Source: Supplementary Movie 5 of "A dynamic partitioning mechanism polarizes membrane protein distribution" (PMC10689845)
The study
The authors use live-cell imaging, mainly in the amoeba Dictyostelium discoideum, to ask how membrane proteins, including lipid-anchored ones, are distributed over the plasma membrane during signalling and cell movement.

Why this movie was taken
It is the chemotaxis assay for PKBR1, an Akt/SGK-related kinase attached to the membrane by an N-terminal myristoyl group. Developed (starved, cAMP-pulsed) Dictyostelium cells co-express PKBR1-KikGR and LimE-mCherry, a biosensor for newly polymerised F-actin. A micropipette filled with 10 µM cAMP, a chemoattractant, is placed in the field. Three panels show the same field: left, PKBR1; middle, F-actin (LimE); right, transmitted light (DIC), which also shows the micropipette. Both fluorescence panels use the "plasma" colour map (dark blue low, yellow high), so colour shows intensity, not a different marker. One frame every 10 s; printed clock (mm:ss) from 00:00 to 03:00. Scale bar 10 µm.

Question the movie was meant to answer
Where on the cell membrane is PKBR1 found when cells are exposed to a cAMP source, and how does this compare with F-actin and with the direction of any movement?

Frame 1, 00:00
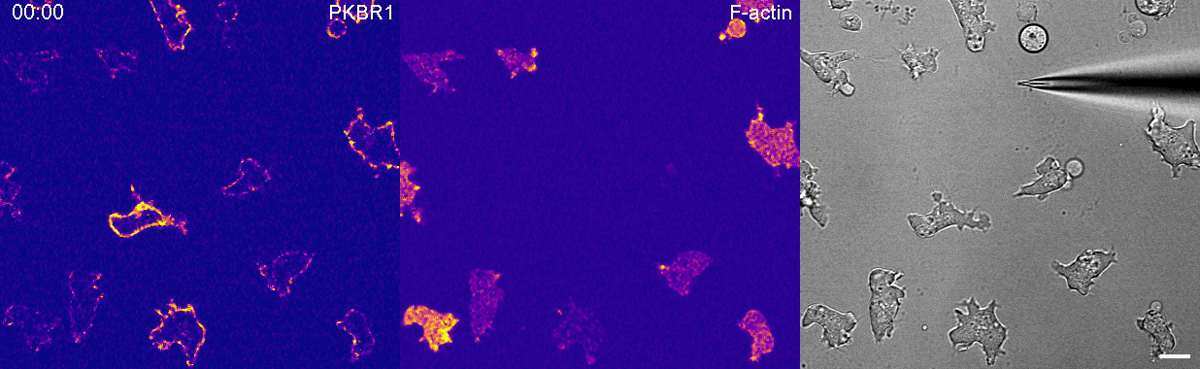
These are developed Dictyostelium cells, starved amoebae that navigate toward cAMP to aggregate. From other work, cAMP binds the receptor cAR1, which is spread fairly evenly over the surface. G proteins then activate Ras, PI3K and TORC2 more strongly on the up-gradient side, and Arp2/3-driven actin polymerisation pushes out a front there, while myosin II contracts the rear. PKBR1 is phosphorylated by TORC2 and promotes this front activity, yet it is held on the membrane by a myristoyl anchor rather than by a PIP3-binding PH domain. The test is therefore whether this front-acting kinase gathers with new F-actin or distributes differently along the membrane.

The cells are already motile and irregularly shaped, but they do not share one clear heading toward the pipette, so a common gradient response is not yet evident. PKBR1 outlines the cell margins with little signal inside, as expected for an anchored protein, and it is already uneven: the brightest cell carries much more around its broad body than on its thin projections. LimE fills the cytosol and concentrates at small protrusion tips, marking local actin assembly. Expression varies, and that brightest PKBR1 cell has no obvious LimE signal, so the two markers must be compared in co-expressing cells. One frame cannot establish which ends are fronts.

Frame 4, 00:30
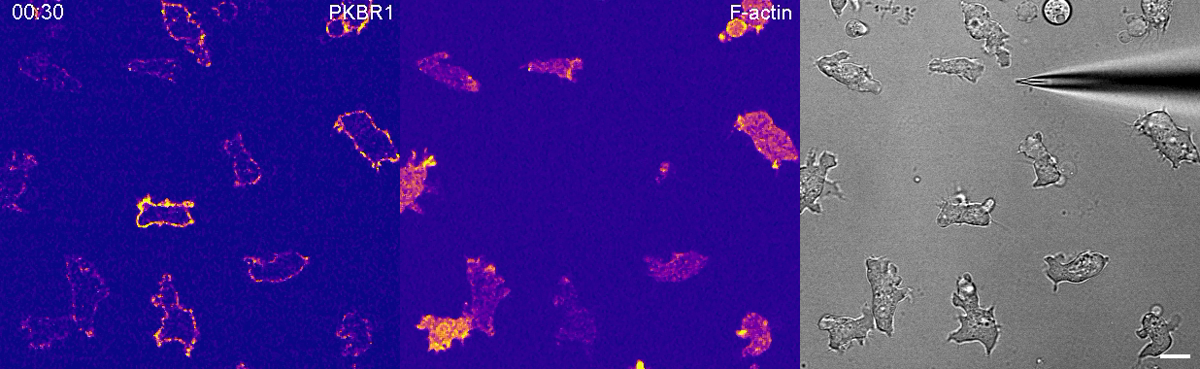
The cells are beginning to polarise toward the cAMP source, though unevenly. The cell just below the pipette builds a broad LimE crescent on its pipette-facing margin by 00:10, which shrinks within about 10 s. A left-edge cell makes an actin patch toward the source, loses it, then pushes out new projections by 00:30. Such bursts probably reflect brief Ras/PI3K-driven Arp2/3 activity, biased but not fixed by the gradient. The small cell nearest the tip keeps its LimE-rich end toward the pipette as it advances, and the star-shaped lower cell extends one main lobe upward. Another cell, in contrast, shows LimE at both ends at 00:10.

PKBR1 does not gather into a matching crescent in the cell below the pipette. It continues around the front as a thin, uneven line, dimmer beside the strongest LimE than on parts of the flanks. A small knob on the far side is bright for PKBR1, but it is just as rich in LimE at 00:10, so it is probably a second actin-filled protrusion with folded membrane and not a resting tail. PKBR1 is therefore not following new actin here, but enrichment at the rear is not yet shown; the star-shaped cell has only a slightly brighter trailing end by 00:30.

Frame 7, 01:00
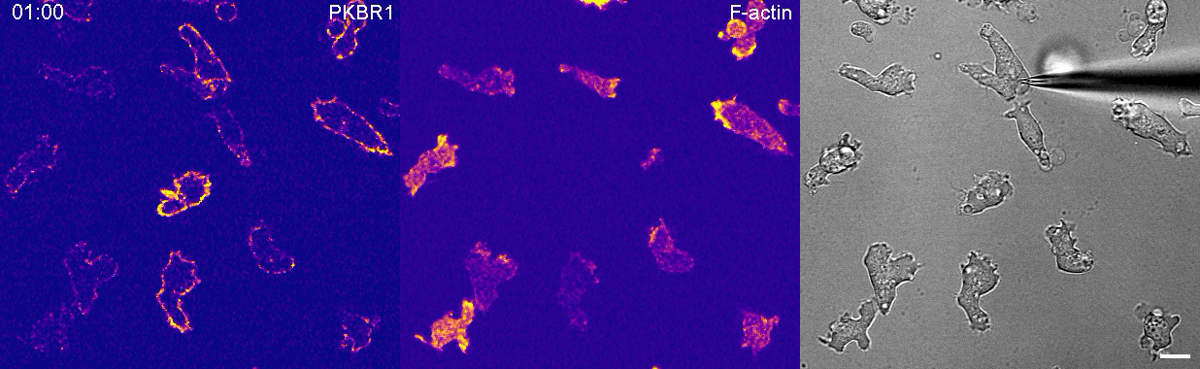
The cells have now largely committed to the cAMP source, turning brief actin bursts into more persistent fronts. The cell beneath the pipette shaft first assembles F-actin at scattered points, then by 00:50 concentrates LimE on its end nearest the tip, and it lengthens behind that front. The bean-shaped cell farther down turns by sprouting a new LimE-rich lobe from its side at 00:40 and drawing its body into line behind it, so its old axis gives way to the gradient. The cells nearest the tip reach it by 01:00.

In the cell beneath the shaft, PKBR1 still has a bright patch at the front at 00:50, but by 01:00 it is clearly stronger at the back. The star-shaped cell, advancing upward with faint LimE on its leading edge, also carries more PKBR1 at its trailing end. The turning cell shows that this takes time: its new lobe is bright for PKBR1 at the tip at 00:40, while LimE is strongest at the lobe's base, and PKBR1 is only mildly stronger opposite the new front by 01:00. Front-activated Ras/PI3K signalling probably lowers PKBR1's membrane retention once a front persists. PKBR1 brightens where two cells crowd at the tip, where overlapping membranes could add signal.

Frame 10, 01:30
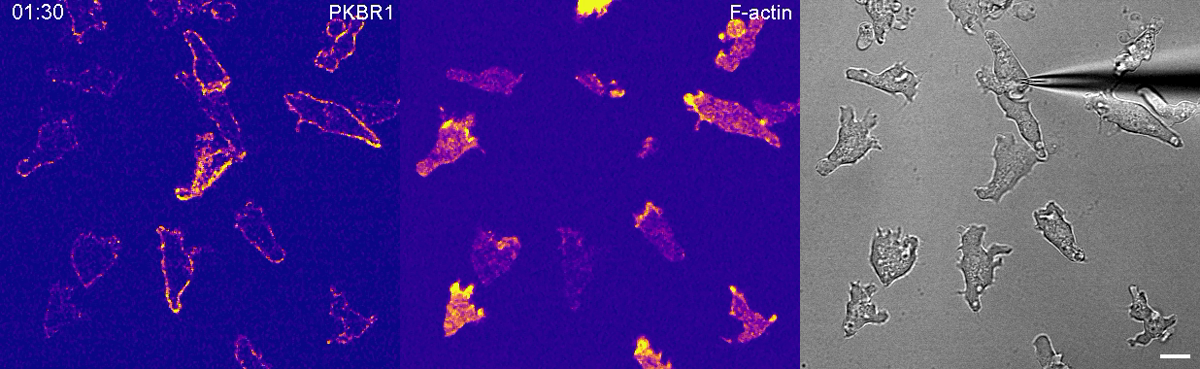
The cells now mostly hold a front-to-back axis toward the cAMP source, and actin assembly shifts within each front without losing that heading. The left-edge cell broadens a LimE-rich front toward the pipette and draws a narrow tail behind it. The lower-left cell, the one richest in LimE, gathers actin into one front patch by 01:10, then splits it into two prongs and a side lobe by 01:30. Its dimmer neighbour does the reverse: two LimE lobes merge into one broad front by 01:10, and actin then concentrates on one side by 01:30. Competing Arp2/3-driven protrusions probably let cells correct their steering. The lower-right cell still has LimE on divergent arms, so it has not settled on a front.

PKBR1 increasingly marks the opposite pattern. The star-shaped cell, now elongated, is the cleanest free-standing case: its tail carries about 1.5 to 1.7 times as much PKBR1 as its front, where its faint LimE is concentrated. In the cell beneath the shaft PKBR1 lines the flanks and peaks at the tail; the left-edge and bean-shaped cells show the same bias at lower signal. The brightest PKBR1 cell is less useful: it lacks LimE and is bright on its rounded rear, along one flank and where it meets the tail ahead. Signal along smooth flanks makes tail folding alone an insufficient explanation.

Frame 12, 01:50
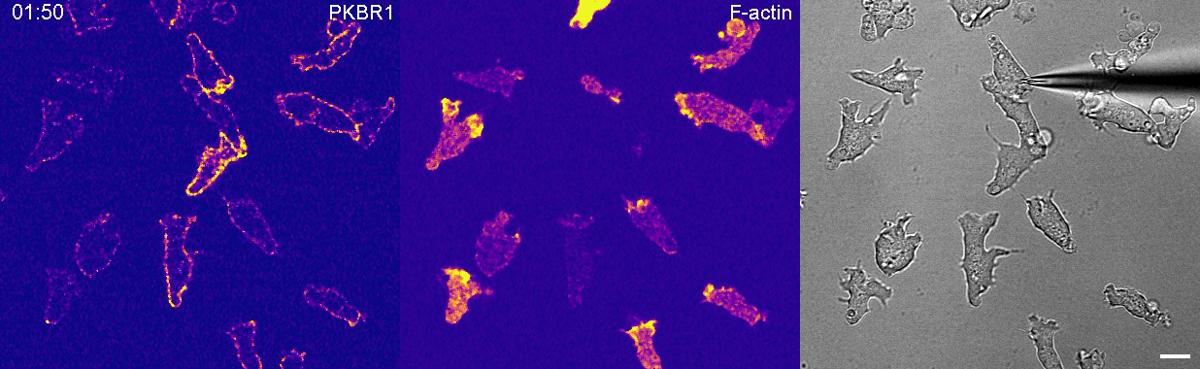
The cells are settling competition between protrusions, most clearly in the lower-right cell. Its divergent arms are gone by 01:40, leaving LimE at both ends of a compact body; by 01:50 it has elongated, with strongest LimE on the pipette-facing end and PKBR1 brightest at the opposite end. Its source-facing side was already poorer in PKBR1 while the arms still diverged, so the asymmetry did not wait for the axis to settle. That fits reduced PKBR1 retention near active fronts, although debris stuck to its tail could add some signal.

Steering continues elsewhere. The left-edge cell splits its front into two LimE-rich lobes while keeping its tail, whereas the lower-left cell's lobes give way to one dominant patch. Its neighbour's broad front mostly loses LimE by 01:50, and PKBR1 lines its margin fairly evenly. The star-shaped cell keeps clearly more PKBR1 on its tail than on its front as it advances, with no neighbour touching that tail.

The segregation is not absolute: the cell beneath the shaft shortens with both LimE and PKBR1 at its rear, where another cell touches it, perhaps reflecting cortical actin or contact. The brightest PKBR1 cell is also bright at its leading contact.

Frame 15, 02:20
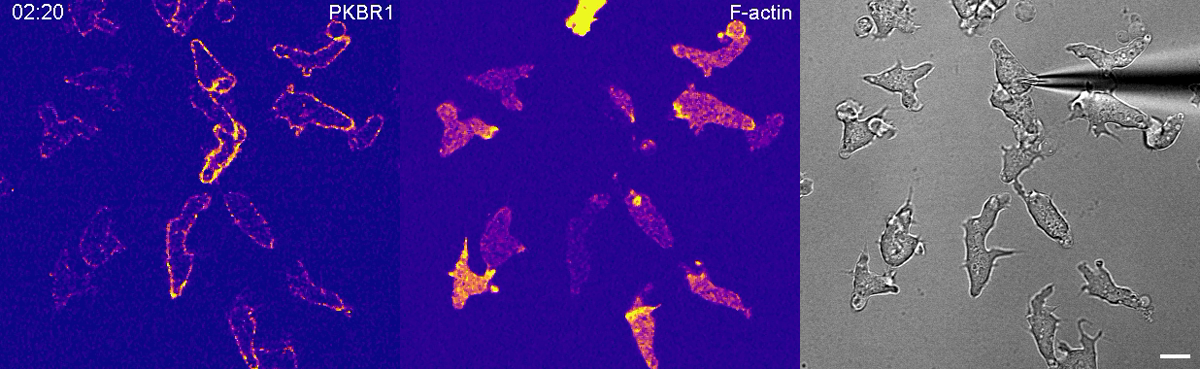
Most cells are keeping their orientation toward the source by selecting and reshaping protrusions. The left-edge cell loses most LimE from its upper lobe by 02:10 but keeps it in the lobe extending toward the pipette. The lower-left cell is less settled, replacing its dominant patch with a sharp upward projection and a side lobe. Probably its protrusions are still competing for the same actin machinery. Its neighbour loses LimE from its source-facing tip and gains some on a side process by 02:20.

The segregation is clear in the star-shaped cell, whose tail stays about 1.6 to 1.8 times brighter for PKBR1 than its front, and in the lower-right cell, where PKBR1 concentrates in the tail while the front sends up a new LimE-marked projection. The cell beneath the shaft fluctuates: at 02:00 its LimE-rich front also carries bright PKBR1 spots, then by 02:20 PKBR1 strengthens along a flank and the back, where some LimE remains. PKBR1 thus stays backward-biased in most cells while actin shifts at the front.

The bean-shaped cell extends a thin process to the tail of the brightest PKBR1 cell. This resembles head-to-tail streaming, but could simply reflect both following the pipette gradient.

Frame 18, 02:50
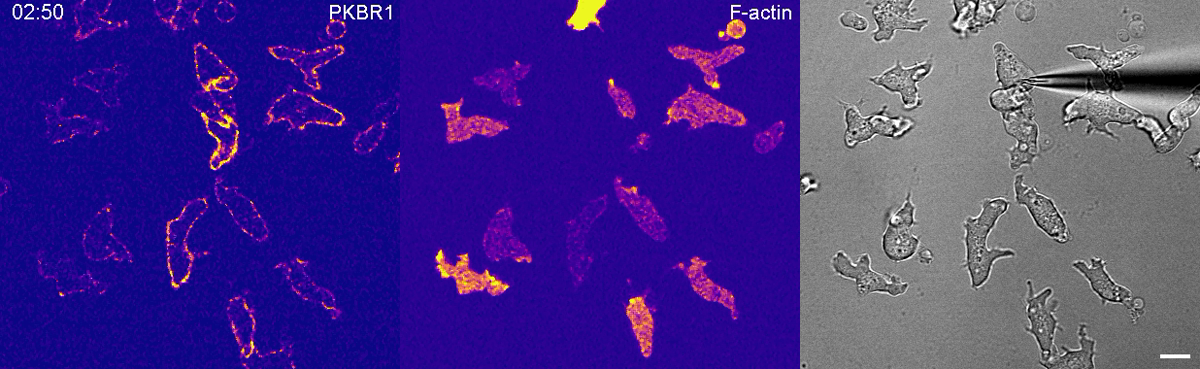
Most cells hold their axes, but the lower-left cell loses its own. Its upward projection shrinks while LimE-rich lobes grow to either side; a patch that looked detached merges with the body, probably because their link lay outside the focal plane. By 02:50 the cell lies across its former axis with strong LimE at both ends, as if two Arp2/3-driven fronts were competing. Its PKBR1 is too faint to interpret. Its neighbour has also stopped advancing, with its LimE now on a side process instead of the end facing the source.

The cell above the shaft sprouts a new LimE-tipped branch by 02:40, with PKBR1 outlining its sides. The left-edge cell's leading lobe loses most of its LimE cap but stays extended, so actin assembly subsides faster than shape.

In the bottom cell, the strong LimE cap persists through 02:30, then most of it is lost by 02:40, while PKBR1 stays strongest along the flanks and rear, although a neighbour's membrane may add signal there. The actin cap can therefore collapse without erasing the PKBR1 bias. The star-shaped cell keeps its PKBR1-rich tail throughout. In the lower-right cell the contrast weakens as PKBR1 also brightens on front projections, making rear enrichment a fluctuating bias.

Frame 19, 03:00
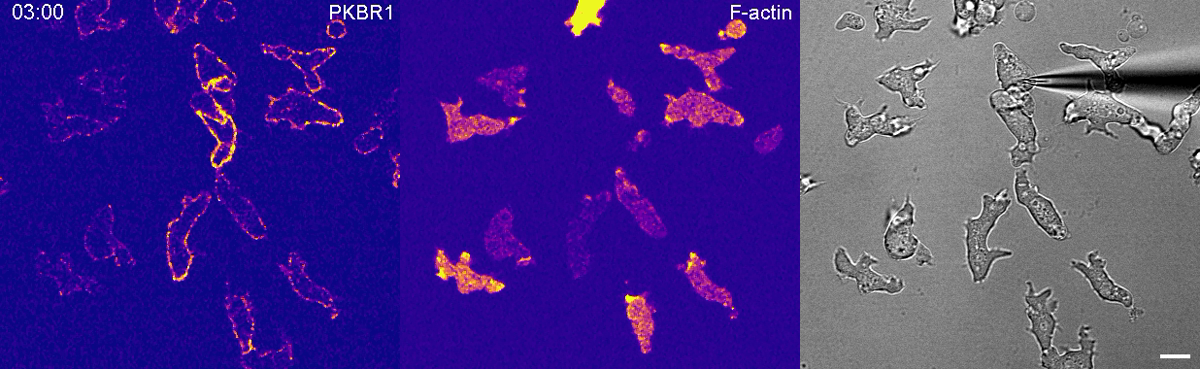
Most cells keep their source-directed axes as the movie ends, while actin assembly flares up again at existing fronts. The left-edge cell's leading lobe, which had lost most of its LimE cap, extends further with a LimE-rich tip, and the bottom cell rebuilds a cap on its pipette-facing end while PKBR1 stays brightest along its flanks and near its rear. These renewed bursts suggest that polarity outlasts any single round of Arp2/3-driven assembly. The lower-left cell remains unsettled, with LimE on several lobes.

The star-shaped cell regains LimE at its front while its tail keeps about 1.8 times as much PKBR1. The cell beneath the shaft still has PKBR1 strongest around its tail and thinner over its advancing end, although LimE persists at the rear too. Above it, the branched cell lengthens one arm as LimE rises and PKBR1 thins at that tip; its newer branch broadens with PKBR1 around its end, where it touches its neighbour.

Overall, PKBR1 favours flanks and rear over active fronts, as a bias rather than strict exclusion. Probably, front signalling weakens its membrane retention. Its location does not show where the kinase is active.

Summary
Starved Dictyostelium cells read a cAMP gradient and convert it into a front that assembles actin and a rear that follows. From other work, cAMP receptors activate Ras, PI3K and TORC2 up-gradient, driving Arp2/3-dependent protrusion. At 00:00 the cells were motile but had no common heading. By 00:10–00:30 LimE flared in brief bursts, some facing the pipette, and by 01:00 many cells had elongated behind LimE-rich ends pointing at it; the nearest reached the tip. The bean-shaped cell turned by growing a new front from its side, and the star-shaped cell advanced about 10 µm per minute. From 01:10 to 03:00 fronts split, merged and lost or regained LimE while most axes persisted. The lower-right cell settled its axis only by 01:50, whereas the lower-left cell lost its own by 02:50. As axes formed, PKBR1 became weaker at many active fronts and stronger along flanks and tails, although the bias fluctuated. Probably, front signalling lowers PKBR1's membrane retention.

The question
PKBR1 stays at the membrane, biased toward flanks and rear, while LimE marks protrusions mostly facing the source. In clear cases, PKBR1 is therefore strongest away from both new F-actin and the direction of advance. The best evidence is the star-shaped cell, which stands free and keeps about 1.3 to 2.1 times as much PKBR1 on its tail as on its front from 01:00 to 03:00; the cell beneath the shaft at 01:00–01:30 and the lower-right cell at 01:50–02:20 agree. The movie answers the question partly: the trend is visible, but rear LimE, new protrusions that briefly carry PKBR1, faint expression, attached debris and overlapping membranes blur it. The brightest PKBR1 cell lacks visible LimE. There is no uniform membrane marker here to correct for folding. In this study's separate wave movie, PKBR1 is also low where PIP3 is high, which supports front-linked depletion. Nothing here measures kinase activity or proves how the bias arises.

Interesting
First, the lower-left cell carries LimE at opposite ends at 02:50 while most neighbours remain oriented. A shallow gradient alone is an unlikely cause, because the bottom cell kept its axis at a similar distance from the tip, about 80–85 µm. High LimE expression may disturb actin, since this cell is the brighter of the two; I am sure of the event, not the cause. Imaging a Ras biosensor across measured gradients and LimE levels would test this.

Second, the left-edge cell's lobe stays extended after losing most of its LimE cap at 02:50, then advances with a LimE-rich tip by 03:00; the bottom cell likewise loses its cap at 02:40 and rebuilds it. Upstream signalling or cortical mechanics could store polarity; I am moderately sure the fronts persist. Co-imaging Ras activity, and briefly inhibiting Arp2/3, could separate these.

Third, some cells line up head to tail below the pipette by 02:20–03:00, although the bean-shaped cell's contact with the tail ahead looks brief. They may relay cAMP, or merely share a route to the source; I have low confidence in relay. In other work streaming depends on adenylyl cyclase ACA and its enrichment at the cell rear (PMC5445419), so cells lacking ACA should align less if relay matters.

